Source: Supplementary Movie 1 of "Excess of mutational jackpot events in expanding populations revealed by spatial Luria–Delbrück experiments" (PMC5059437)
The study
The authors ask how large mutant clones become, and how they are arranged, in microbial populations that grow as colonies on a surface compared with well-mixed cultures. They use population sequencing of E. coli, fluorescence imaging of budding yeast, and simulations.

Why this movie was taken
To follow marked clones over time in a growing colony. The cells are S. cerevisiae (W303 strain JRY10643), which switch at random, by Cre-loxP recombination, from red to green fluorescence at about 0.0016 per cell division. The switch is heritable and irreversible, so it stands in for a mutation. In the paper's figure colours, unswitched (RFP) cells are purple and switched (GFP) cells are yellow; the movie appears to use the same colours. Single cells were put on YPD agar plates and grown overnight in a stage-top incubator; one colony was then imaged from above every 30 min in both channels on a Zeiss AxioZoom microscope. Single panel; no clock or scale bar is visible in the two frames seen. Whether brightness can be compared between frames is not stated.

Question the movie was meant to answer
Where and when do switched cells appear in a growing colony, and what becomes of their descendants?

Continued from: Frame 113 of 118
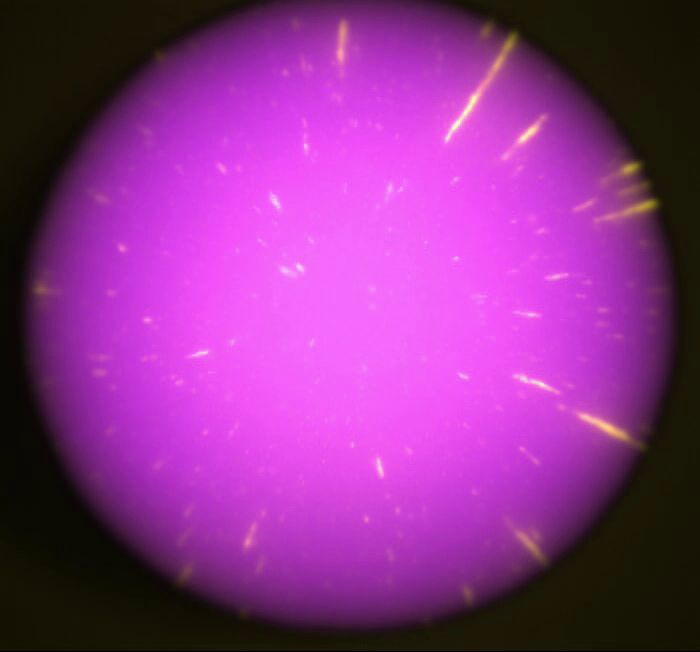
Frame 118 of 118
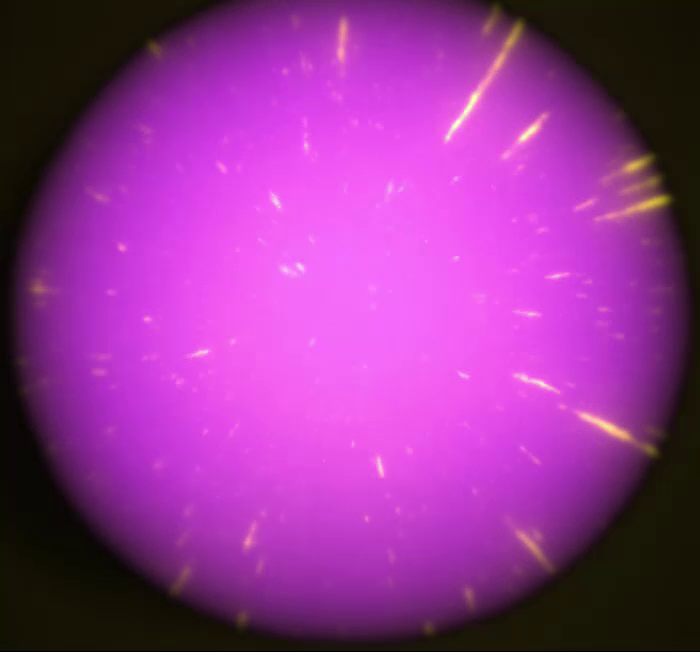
Rim cells are still spreading the colony at almost the same radial speed: its diameter grows about 4% in 2.5 h, while the large inner GFP pair and older streaks stay fixed. Switched lineages still at the edge keep extending. The upper-right clone, its newer companion and all three right-edge clones advance about as far as the front. Those three lengthen side by side without merging, so unswitched cells probably still grow between them. The lower-right patch's faint tip becomes more distinct at the edge, so that lineage has not lost its place.

The top clone, its overtaken counterpart and the left-edge clone advance a quarter as far or less. Young clones at the upper-left and bottom rims become clearer, probably as GFP accumulates and their cells divide.

At the end, most switched clones remain specks, and only a few that held the front form long, narrow streaks. No streak broadens into a dominant sector, so no strong growth advantage of switching is evident; timing, position and chance could explain the differences in size.

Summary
Budding yeast cells cannot move, so each cell's position depends on division and pushing by neighbours. The RFP-marked colony becomes faintly detectable about 5 h after imaging begins and grows nearly exponentially until about 18 h. The first GFP clones, descendants of switched cells, then stand out as specks. By 22 h the colony spreads by steady radial steps, and by 29.5 h inner clones barely move, showing that lateral growth is confined to the rim. Nutrient depletion and crowding behind the rim probably cause this. The front then slows gradually: its hourly advance roughly halves between 20–22 h and the end, from about 3% to 1.5% of the final radius.

New clones keep emerging in the outer zone, but most lose the front and stay as specks or short streaks. The upper-right clone first appears as a faint rim speck at about 32 h. By 58.5 h it is a radial streak about 40% of the colony's radius, its inner end still fixed.

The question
The movie answers the question partly. It shows clearly what becomes of the visible clones. Early ones are scattered through the colony and left behind (frames 37, 45 and 60), whereas later ones emerge mostly near the rim (frames 64–118). Clones that hold the front extend into narrow radial streaks. Others stop when unswitched neighbours take their place, as happens to the upper-right clone's neighbour (frames 92–113) and the top clone (frames 98–118). Clone size therefore depends on arrival at the front and time kept there, with chance probably important. In other yeast work, small clones came from switches behind the front, whose cells fell out of the growing layer and stopped dividing (PMC10089160).

The moment of switching is not seen, because GFP accumulates later. Tiny or buried clones may be missed, and one colony gives no reliable size distribution.

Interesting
1. Three right-edge clones lengthen side by side while remaining separate, and most long streaks lie on the colony's right half. They could be independent switches, or fragments of one lineage separated by unswitched cells. The clustering may be chance. Confidence is low; barcoded switching cells and angular statistics from many colonies would tell.

2. The lower-right streak stops, but another continues almost in line beyond a gap. The second began as a faint rim spot beside the first streak's tip at about 38 h, while that tip was still near the edge, and brightened over the next hours. That favours a separate recent switch, but a few cells split off from the first lineage, perhaps in a hidden layer, could also have re-expanded. Confidence in the alignment is high, but in shared ancestry low. Confocal time-lapse or barcode sequencing on both sides of the gap would test it.

3. The front slows although a dividing rim of fixed width and fixed division rate would keep it steady. The agar may be running out of nutrients or drying, or the rim may be thinning. Confidence in the slowing is high, because the fixed inner clones rule out a change of magnification; confidence in any cause is low. Colonies on thicker or richer agar, with single-cell division rates measured at the rim, would separate these.

